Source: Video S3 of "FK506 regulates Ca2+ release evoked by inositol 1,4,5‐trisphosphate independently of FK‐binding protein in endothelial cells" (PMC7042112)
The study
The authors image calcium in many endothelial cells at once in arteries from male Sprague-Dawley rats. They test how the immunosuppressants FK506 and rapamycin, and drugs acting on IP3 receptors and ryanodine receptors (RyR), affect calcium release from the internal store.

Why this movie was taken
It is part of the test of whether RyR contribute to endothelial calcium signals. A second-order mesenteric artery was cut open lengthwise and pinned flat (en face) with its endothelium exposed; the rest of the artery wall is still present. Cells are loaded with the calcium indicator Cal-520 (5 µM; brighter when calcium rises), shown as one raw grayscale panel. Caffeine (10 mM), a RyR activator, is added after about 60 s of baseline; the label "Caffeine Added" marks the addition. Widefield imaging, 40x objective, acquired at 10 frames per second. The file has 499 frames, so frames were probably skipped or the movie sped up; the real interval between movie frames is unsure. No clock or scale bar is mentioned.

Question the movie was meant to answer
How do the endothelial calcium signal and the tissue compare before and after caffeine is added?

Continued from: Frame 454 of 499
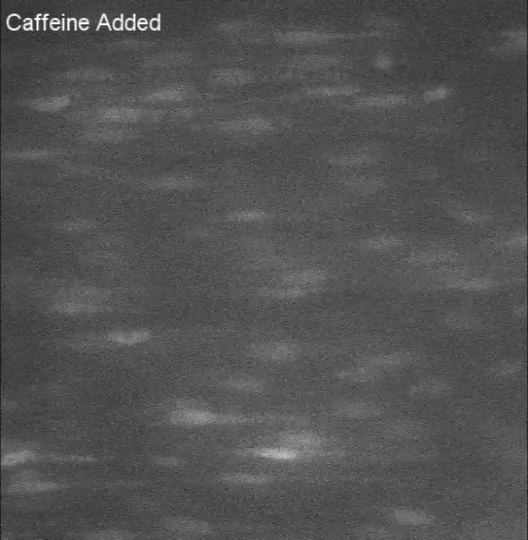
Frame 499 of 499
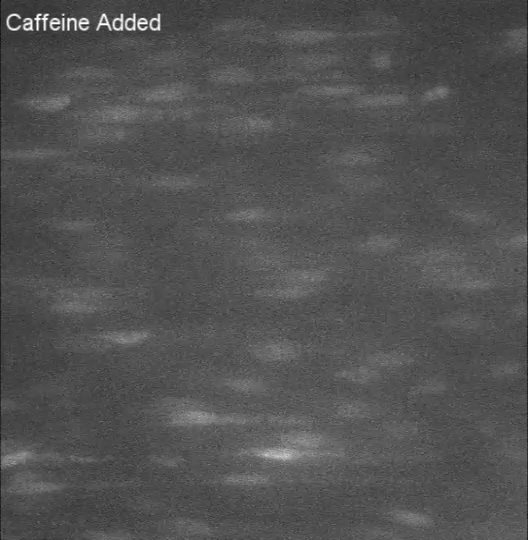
The arterial wall has all but settled, with the smooth muscle probably close to its resting tone. The attached endothelium lengthens by no more than a few tenths of a percent across the cells' long axes: cells opposite the brightest one edge outward barely measurably, while those from midfield through the brightest cell hold their places. The sheet remains about 6% shorter than at baseline, which a trace of muscle tone or incomplete recoil of the wall could explain.

Endothelial Cal-520 stays quiet to the end, with changes no larger than flicker and small focus shifts. Over the whole movie, caffeine is followed by a strong, transient contraction across the cells' long axes, as expected from RyR release in smooth muscle, but by no endothelial wave and no brightening beyond what crowding explains. This argues against a large RyR response in these cells, although a weak or brief one during the defocused contraction could be missed. The local signals at rest suggest that at least a few cells had releasable calcium, but no IP3-receptor stimulus tests whether the stores of the whole sheet were full. No such local signal is seen in this late phase either; caffeine's inhibition of IP3 receptors, chance or softer focus could each explain that.

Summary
The endothelium is a sheet of aligned cells bound to a wall whose smooth muscle wraps across their long axes. At baseline (frames 1–64) it was mostly quiet, with small local Cal-520 rises in the region of two bright cells (about frames 3–25 and 39–50), probably IP3-receptor release. Caffeine was labelled from frame 70, and from frame 74 the sheet narrowed across those axes by roughly 40%, fastest before frame 90 and to a minimum around frames 108–118, while spacing along the axes held. Caffeine probably opened RyR on the muscle's store, and the released calcium drove contraction. Re-lengthening was visible by frame 128, about half complete at 205 and slow after 265. It probably reflects falling muscle calcium and wall recoil. At frame 499 the sheet remained about 6% shorter than at the start. No endothelial wave followed caffeine. Average field brightness rose by about 55% and fell again, closely following how crowded the tissue was.

If the label marks 60 s and frames are evenly spaced, each frame is roughly 0.85–1 s. Contraction then took about 30–40 s and the whole movie about 7–8 minutes.

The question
The movie answers partly. The tissue difference is clear: cells are well spaced in frame 1, crowded and defocused in frame 90, still strongly compressed in frame 137, partly re-spread in frame 205 and nearly restored in frame 499. The calcium comparison is weaker. Brightness changed mainly with focus and crowding, and late Cal-520 resembles baseline, so no large or sustained endothelial response is evident. Frames 74–94, when an early RyR response might be expected, are too mobile, and later too blurred, to exclude a weak or brief one. Muscle calcium was not resolved, and no stimulus tested the endothelial stores across the sheet. Two companion movies help: acetylcholine visibly raises Cal-520 in many cells of an opened artery, and in a dissociated aortic endothelial patch acetylcholine raises it while caffeine produces no rise.

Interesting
1. The field's brightness multiplied by tissue width stayed within about 8% of its baseline value, and brightness at a given width was nearly the same during contraction and relaxation. Crowding of dye-loaded cells therefore explains most of the haze, though brightening and shortening began within about a frame of each other, so a small calcium rise in muscle or endothelium could hide there. Confidence is moderate, since the camera's dark level is unknown. Confocal imaging of both layers with contraction blocked, plus a calcium-insensitive dye, would test it.

2. Strain was uneven between neighbours. The paired streaks at the field edge were about half their baseline distance apart at frame 205, when the tissue was roughly 80% of its width, yet were fully re-spaced by 499. The lining probably formed shallow lengthwise folds. Confidence is moderate; depth-resolved imaging with a membrane or elastin label would test it.

3. Local calcium signals were visible at rest, but none of similar size appeared in the steady frames 300–499, and strong compression produced no obvious wave. Caffeine may have suppressed IP3 receptors; in permeabilized cells high concentrations inhibit the type 1 receptor (PMC4080982). Chance and softer focus are alternatives, and the cells may respond weakly to this deformation. Confidence is low. Longer baselines with and without caffeine while contraction is blocked, and contraction by high potassium without caffeine, followed by acetylcholine, would help.

